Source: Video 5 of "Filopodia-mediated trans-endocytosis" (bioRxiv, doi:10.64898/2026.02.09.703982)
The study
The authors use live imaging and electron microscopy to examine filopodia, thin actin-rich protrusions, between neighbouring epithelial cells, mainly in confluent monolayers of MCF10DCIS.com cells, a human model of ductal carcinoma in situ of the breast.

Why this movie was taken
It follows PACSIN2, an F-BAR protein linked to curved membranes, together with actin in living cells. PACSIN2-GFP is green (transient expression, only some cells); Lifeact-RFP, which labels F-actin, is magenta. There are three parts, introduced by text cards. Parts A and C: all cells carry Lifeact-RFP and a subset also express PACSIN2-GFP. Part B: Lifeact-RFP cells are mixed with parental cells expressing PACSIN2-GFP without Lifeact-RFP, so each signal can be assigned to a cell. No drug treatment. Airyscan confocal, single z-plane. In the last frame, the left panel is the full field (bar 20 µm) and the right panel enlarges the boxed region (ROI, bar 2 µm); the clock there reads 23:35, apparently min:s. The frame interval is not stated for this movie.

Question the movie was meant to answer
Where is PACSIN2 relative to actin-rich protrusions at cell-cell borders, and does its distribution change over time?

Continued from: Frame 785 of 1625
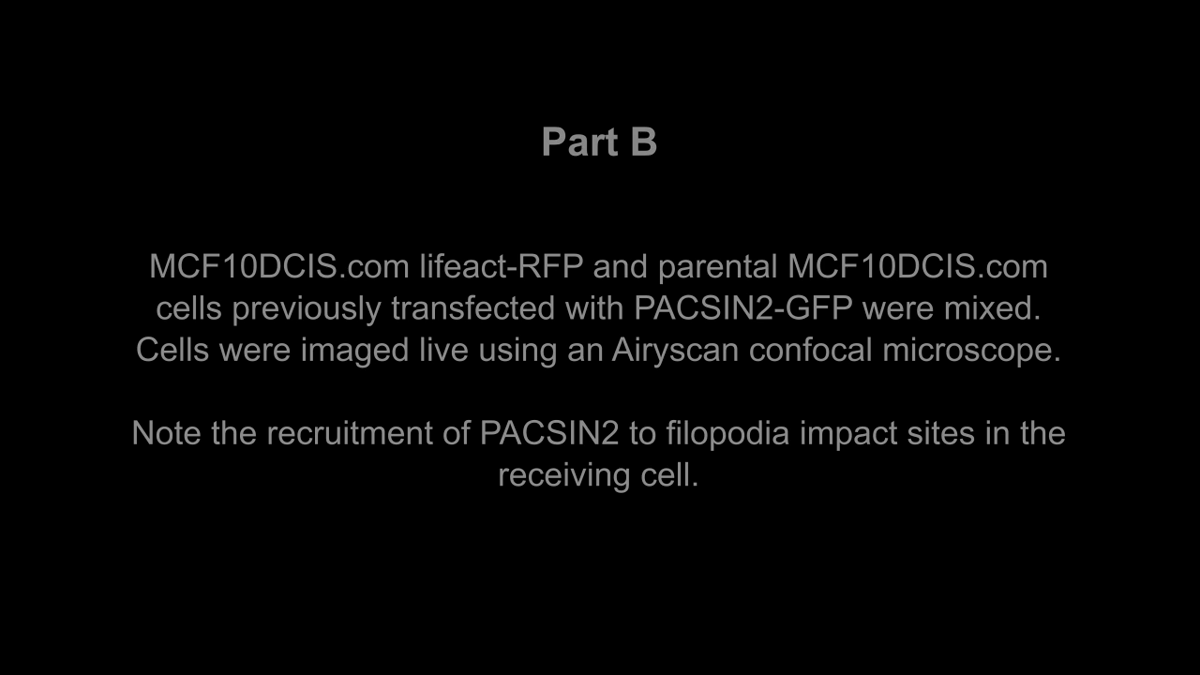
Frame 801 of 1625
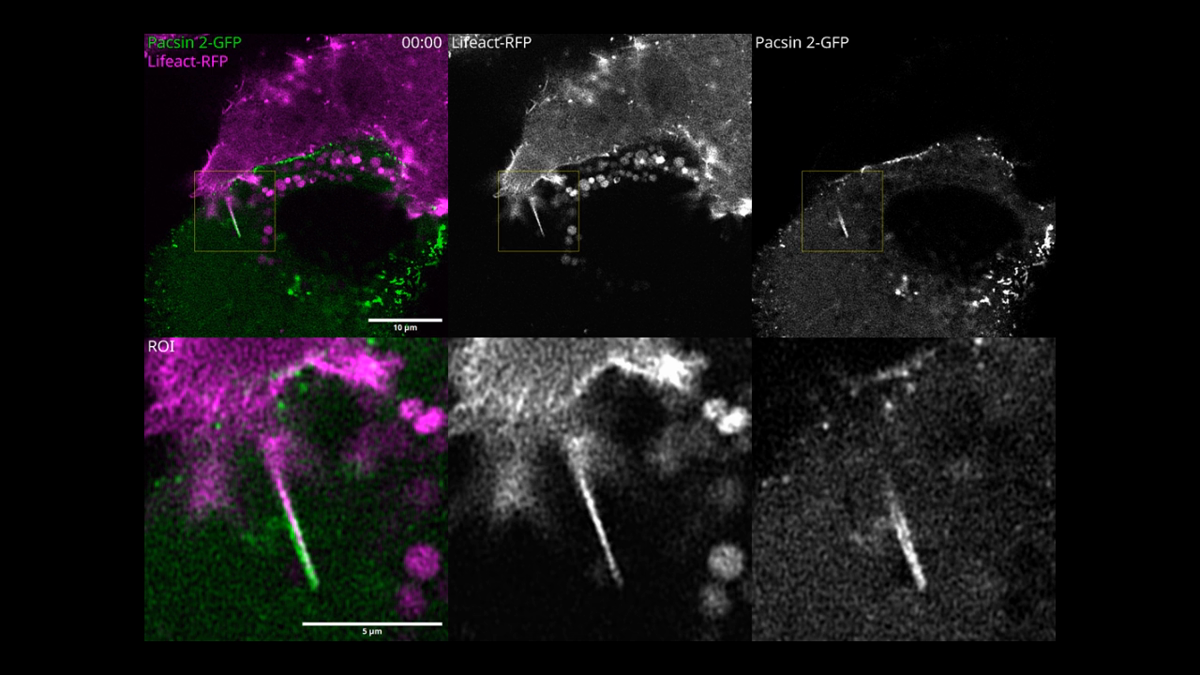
The mixed culture answers much of Part A's ownership question: a Lifeact cell sends a straight filopodium about 5 µm long into the territory of a PACSIN2-GFP cell, and that receiver's PACSIN2 lines it. The coat covers roughly the distal 3-4 µm, is strongest toward the tip and fades toward the base, which fits a receiver membrane sleeve bent around the finger, though a groove over or under the cell is possible in one plane. A broader Lifeact lobe beside it lacks a matching coat, so narrow curvature probably matters more than contact alone. The finger is already coated at 00:00, so recruitment order is unseen.

PACSIN2 also forms short rods on the receiver's far side without Lifeact, perhaps from unlabelled neighbours' fingers or overexpression.

Round RFP-channel bodies crowd the part of the receiver between its nucleus and the Lifeact cell, with only a few elsewhere; they may be autofluorescent lysosomes or ingested material, so my earlier note overrated enclosed signal as evidence of filopodial transfer.

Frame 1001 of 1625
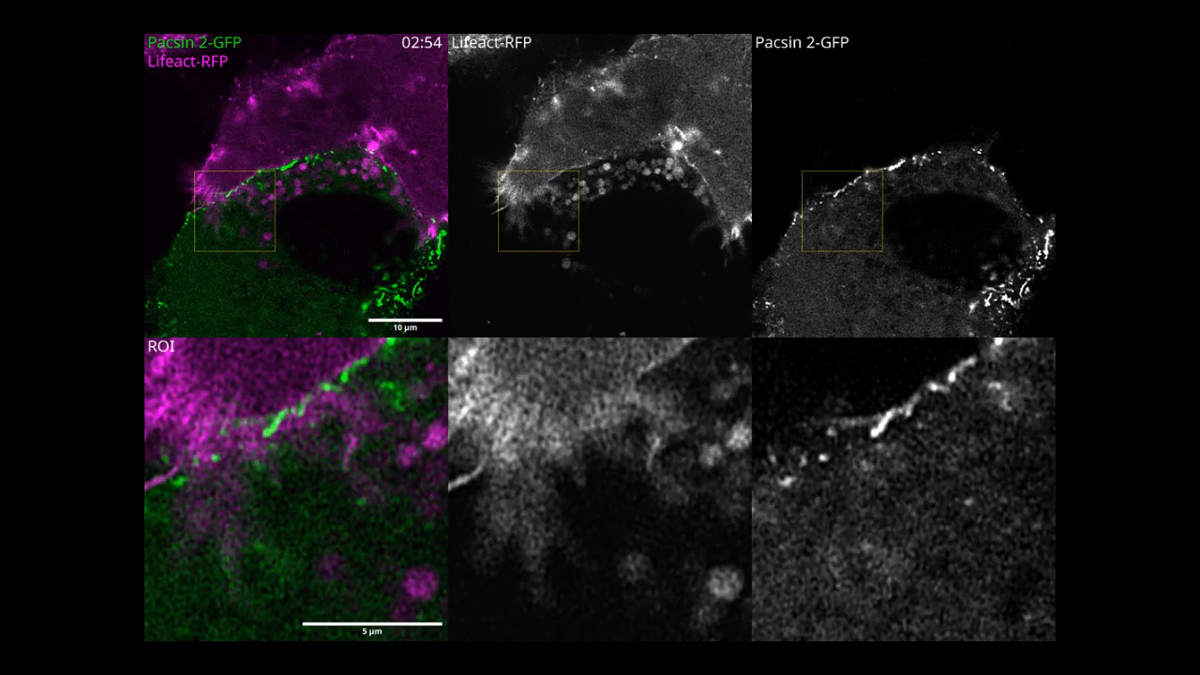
The Lifeact cell withdraws its long filopodium, and the receiver's PACSIN2 coat shortens with it. From about 00:36 to 01:45 the finger's tip retreats about 2.7 µm, a steady 2.4 µm per minute. The coat's end follows it closely and shrinks from over 3 to 2 µm by 01:24 at almost unchanged brightness, as a curvature-following sleeve should. The finger's Lifeact dims around 00:52 but never leaves and brightens again in the stub, so the coat does not outlast its core here. Instead PACSIN2 disperses between 01:29 and 01:40 while the actin stub, over 2 µm long, remains. A blurred PACSIN2 patch without Lifeact stays about 1 µm beyond the stub and fades in place by about 02:20; it may be leftover membrane, but shows no inward travel.

A second finger, nearer the nucleus and about 2 µm long, reveals the order. Its Lifeact is visible from 01:08, yet PACSIN2 rises above background only at about 01:40 and peaks near 02:11. The sender's actin therefore precedes the receiver's coat by about half a minute. By 02:54 only a faint, curved actin strand remains.

Meanwhile PACSIN2 builds into a bright beaded line along the border, later as Lifeact there weakens, perhaps on small membrane folds or under junctional tension. The sender's diffuse lobe stays largely uncoated.

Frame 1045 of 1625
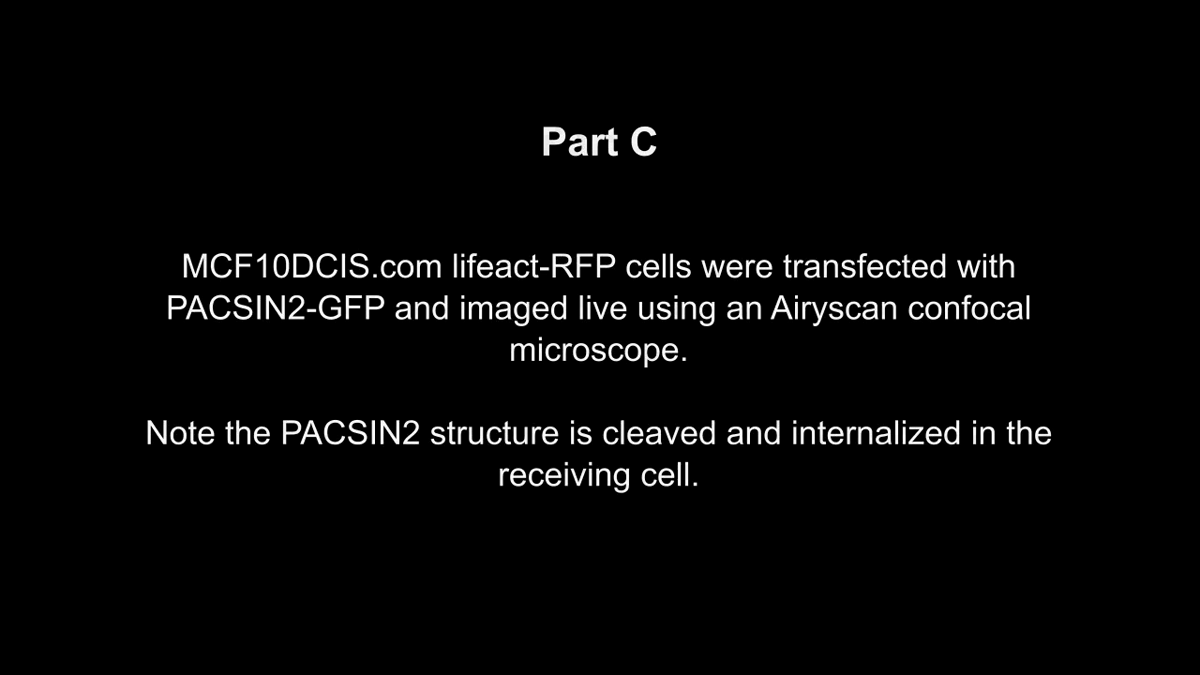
In the last 16 seconds of Part B, the Lifeact cell still presses on the receiver. The faint curved strand left at 02:54 becomes a straighter, slightly brighter actin rod, about 1.5 µm long, at 03:04 and remains at 03:10, so the finger probably straightened or returned to the plane. It carries at most a faint PACSIN2 streak, but about a micrometre deeper a small PACSIN2 punctum, already present at 02:54, brightens further and stays put. It could be the coated tip of a finger leaving the plane, a remnant of the earlier sleeve, or a vesicle; without visible movement or enclosed Lifeact, it does not show scission. PACSIN2's border line brightens further as this finger's coat is lost, so that pool is steadier than the finger coats.

Part C's card claims cleavage and internalization, a different fate from the collapse seen so far. Convincing evidence would be a rod losing its connection to the border and then travelling inward. With Lifeact in every cell again, actin on it could come from either side, including receiver actin that drives uptake.

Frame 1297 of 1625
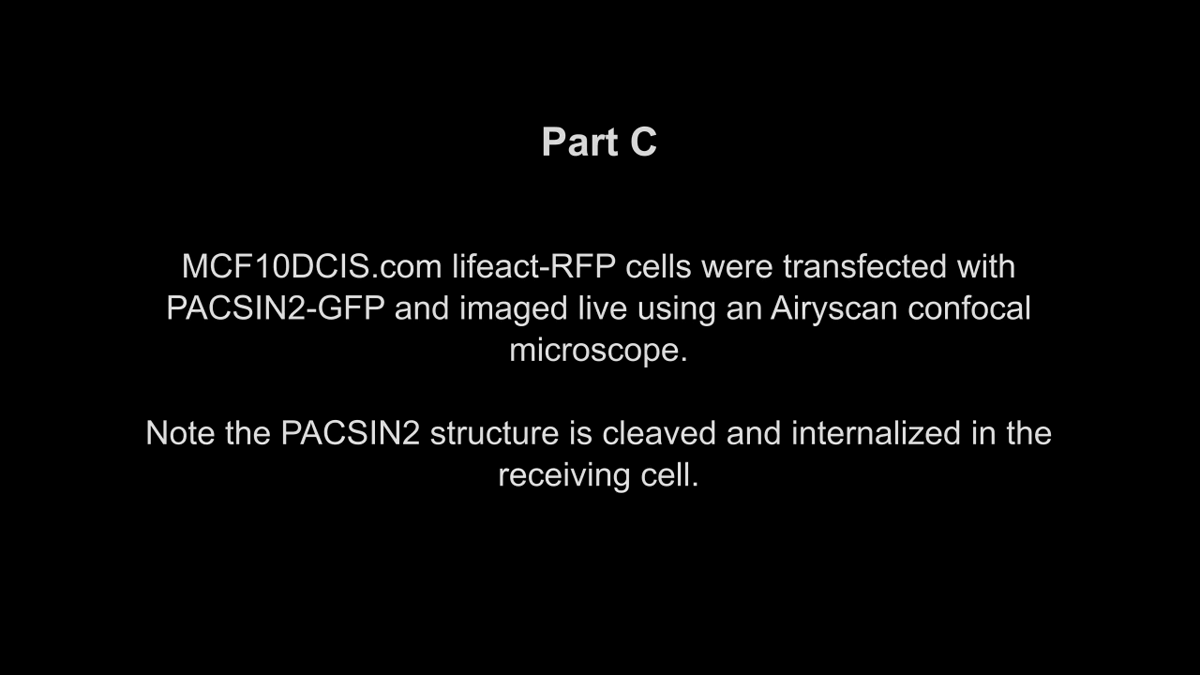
The MCF10DCIS.com cells of Part C have not appeared; the card stays up and only begins to dim, so neither PACSIN2 nor actin has shown anything new, and cleavage remains the authors' claim.

The fate of the coat after a cut deserves thought in advance. If a receiver severs a sleeve with the finger tip still inside, the product should be a double-membraned body: receiver membrane outside, a piece of the sender within. PACSIN2 need not stay on it. In other work on caveolae, phosphorylation by protein kinase C loosens PACSIN2 from the membrane and favours caveolar departure from the surface. A rod that fades near the border could therefore mean relaxation, as probably happened in Parts A and B, or uptake followed by uncoating. A rod that stays bright, shortens or rounds up, and drifts inward would better support internalization.

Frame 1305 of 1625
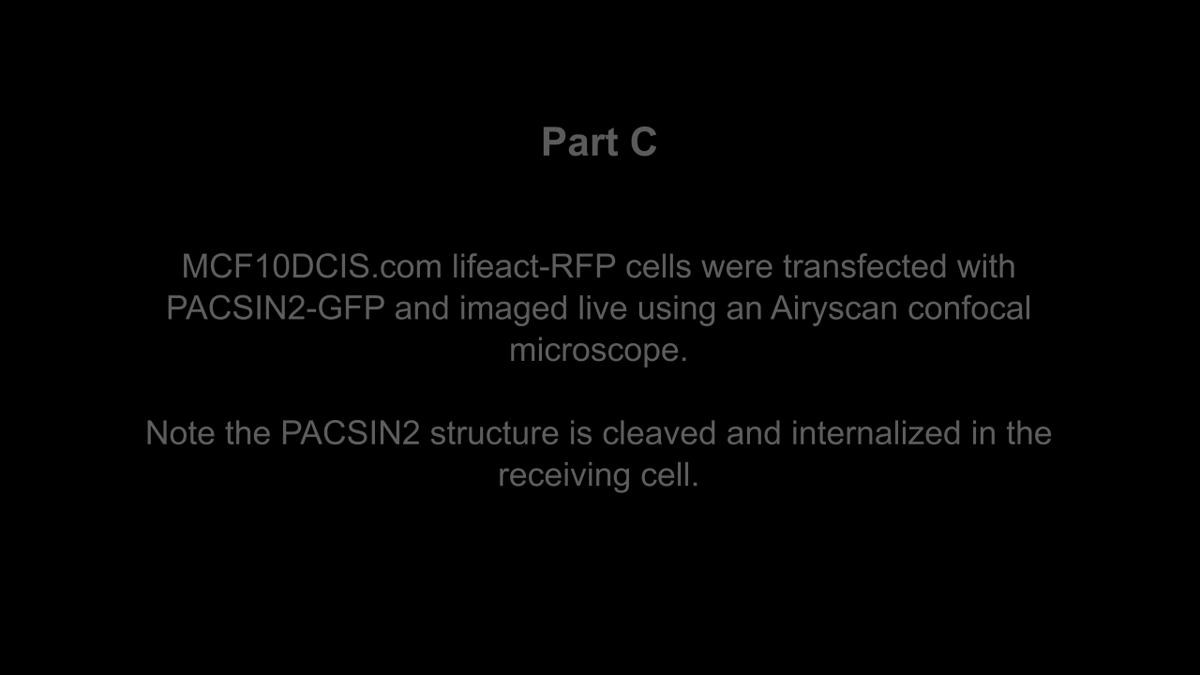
The MCF10DCIS.com cells of Part C are still out of view. Only the card fades, so PACSIN2 and actin have done nothing observable and the cleavage claim remains untested.

One point to settle when they appear is what gets cut. Pinching off an empty invagination needs one membrane to be severed, a step that dynamin completes within seconds in other endocytic systems. Freeing a sleeve that still holds a filopodium means breaking the sender's membrane and actin bundle as well, probably with help from pulling by either cell or local actin disassembly. A PACSIN2 rod that separates after its actin finger has withdrawn would therefore suggest ordinary tubule scission, whereas one that leaves with actin inside could carry a piece of the neighbour. PACSIN2 might also merely thin out mid-rod, leaving the membrane continuous but looking cut.

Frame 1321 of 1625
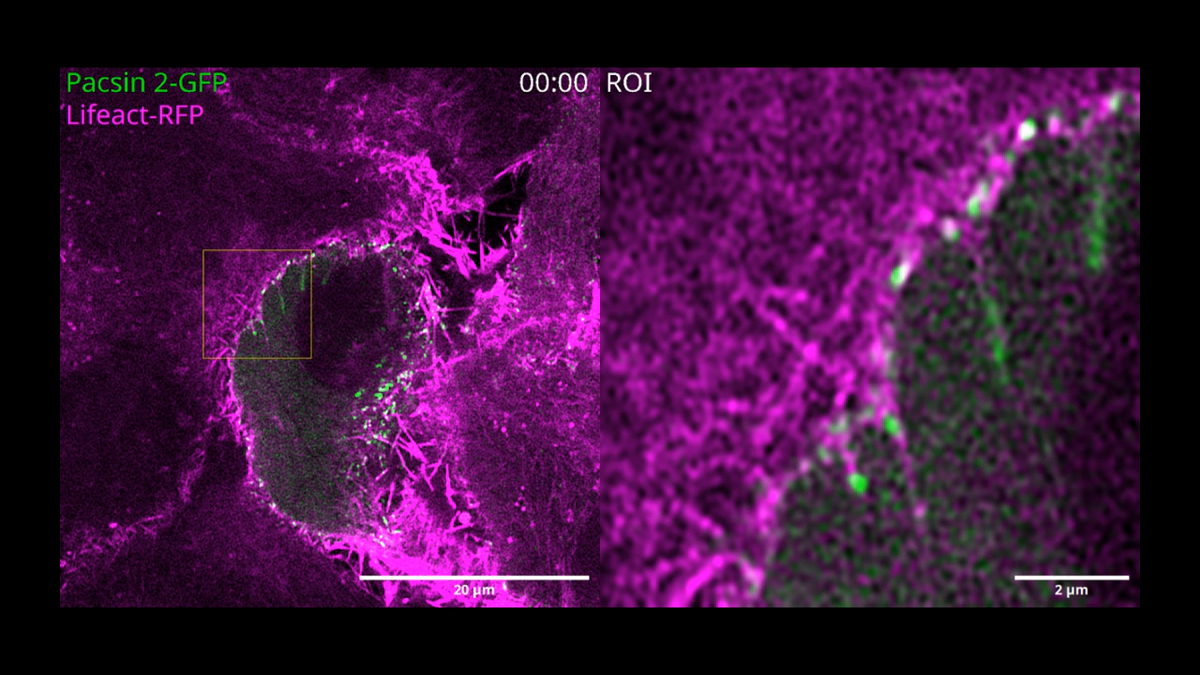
The PACSIN2-expressing cell enters Part C at 00:00 already invaginated along its border with a neighbour that shows no detectable GFP, and several states of contact coexist within a few micrometres. One thin actin thread crosses the border and leads to a PACSIN2 rod about 1.5 µm long, so the coat again covers the deeper part of an apparent finger. A second rod, nearer the nucleus, has no clear actin: its finger may have withdrawn, be too dim, or lie outside the plane. Further along, an actin finger about 2 µm long has PACSIN2 only near its base, while a shorter protrusion ends in a bright punctum. The distal coat is therefore common but not universal.

PACSIN2 puncta also bead the border among actin spots, probably small folds or fingers cut across. On the cell's opposite side, many puncta and short rods sit beside dense neighbouring filopodia.

The rods with faint or missing links to the border are candidates for cleavage, but one time point cannot show that any is detached.

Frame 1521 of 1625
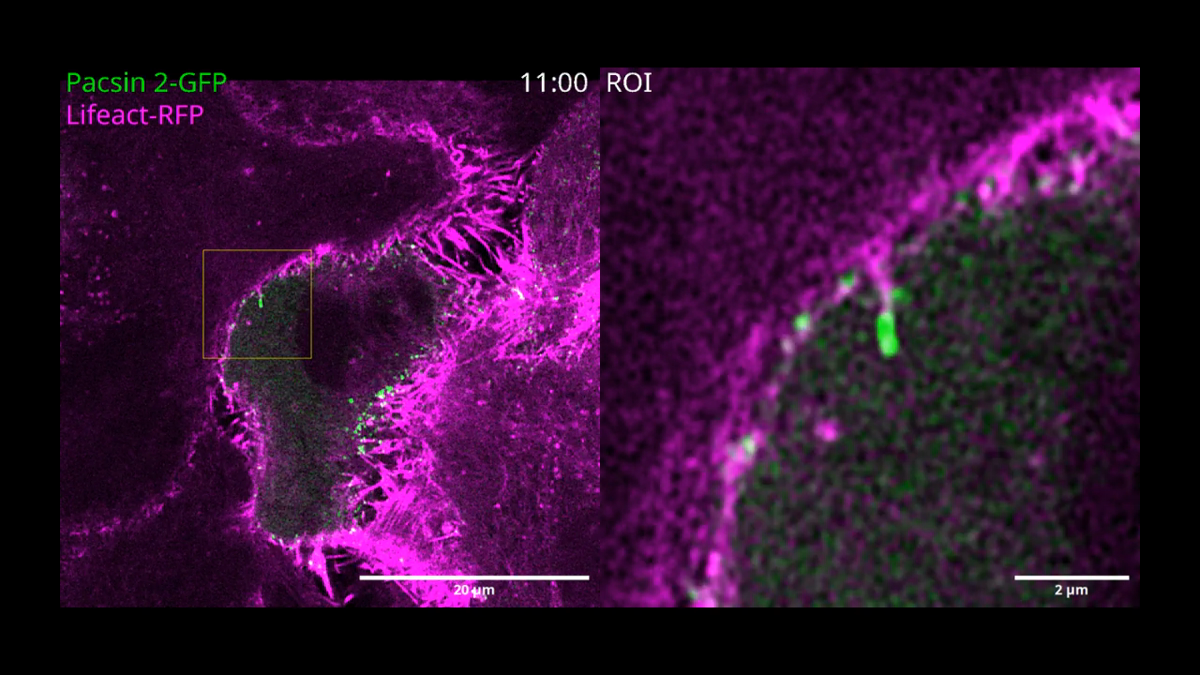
The receiver coats a finger that is already inside it, and the coated sleeve later breaks in two. The 2 µm Lifeact thread that had PACSIN2 only near its base is lined by a coat of about 1.9 µm at 01:34, so actin again comes first. The coat lengthens to about 2.9 µm by 06:17 while Lifeact fades from all but its proximal end; the PACSIN2 tube then reaches well beyond visible actin and may be mostly empty.

By 07:04 it has split into an actin-containing stub capped by PACSIN2 and a deeper body about 1 µm long, separated by about 0.8 µm. The body lies where the rod's distal part had been, holds no Lifeact above the cytosol, dims by 07:51 without moving inward, and is gone at 08:38. In caveolae, dynamin joins only as PACSIN2 leaves (PMC9282494), so loss of the mid-rod coat would suit scission, but local uncoating or a bend out of plane would look similar. Transport, uncoating or focus could each explain the loss, so internalization and transfer of the neighbour's actin remain unproven.

An earlier, fainter rod is another candidate: detached from the border by 01:34, it shortens from about 1.7 to 1.1 µm by 02:21 and leaves only puncta by 03:55. The stump stays coated, ending an actin stalk in a short, strong PACSIN2 rod at 11:00.

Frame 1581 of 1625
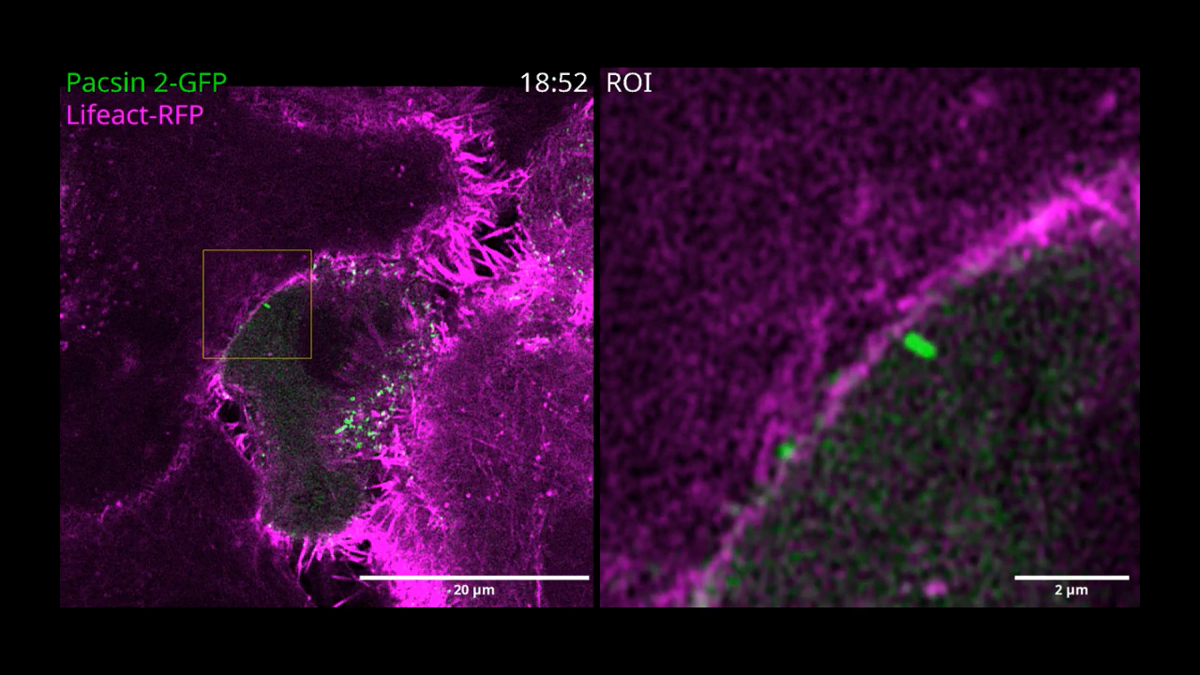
The receiver's PACSIN2-coated sleeve apparently breaks a second time, now with clear retraction of the actin. At 11:00 an actin stalk feeds the coated rod; by 11:47 the actin has pulled back to a stub, while the distal coat has shortened to about 0.7 µm, rounded and shifted slightly inward, leaving a gap of roughly half a micrometre. That fits scission as the finger withdraws, with no clear Lifeact carried away. The body has faded to at most a trace by 12:34, less than a minute later, so its uptake, uncoating or loss from the plane remains unresolved.

The stump does not clear. PACSIN2 puncta or short rods sit beside it at every time point from 12:34, and from 15:43 one rod about 0.7 µm long holds nearly the same place, brightening by 18:52 and ending just short of the border, without visible actin from 16:30. It could be a sleeve left after retraction, an empty tubule, or a freed one, so PACSIN2 need not fade with the finger's actin and can persist for minutes.

On the receiver's opposite side, the PACSIN2 clumps present since 00:00 remain, some now set back from the filopodial fringe. They are neither more numerous nor clearly larger than at the start, so they do not show a build-up of internalized membrane.

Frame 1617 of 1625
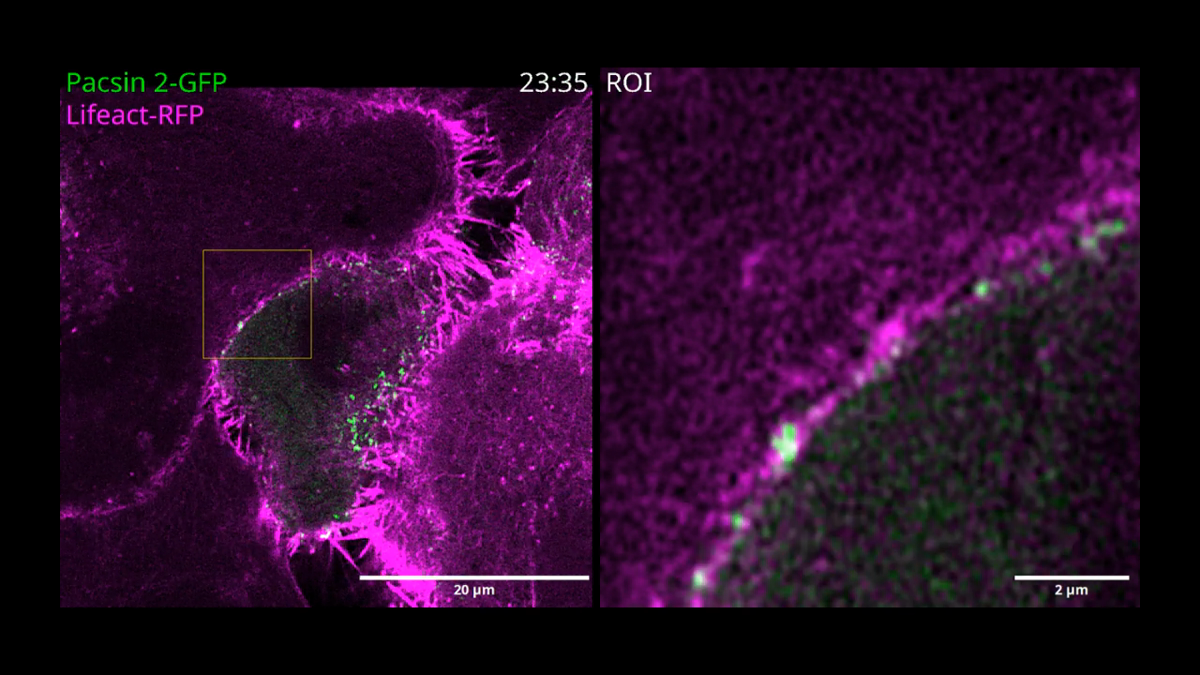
The receiver disposes of its last PACSIN2 rod almost in place, so this event adds little support for internalization. After at least three minutes without visible actin, the rod stays bright at 19:39 while shortening slightly and tilting, then is gone by 20:26, leaving at most a faint punctum beside the border. PACSIN2 could have come off an empty tubule as it relaxed, or the structure could have been pinched off and left the plane; no inward travel is seen.

The border then quiets. Through 22:48 an actin band runs along it without long coated fingers. At 23:35 PACSIN2 again beads the edge, with one bright cluster overlapping an actin spot, perhaps a shallow new impact or a finger cut across.

On the opposite side, the PACSIN2 clumps persist, outlasting the rods. Across the movie, PACSIN2 marks transient invaginations in receivers; severing is plausible, but the fate of the severed pieces remains unseen.

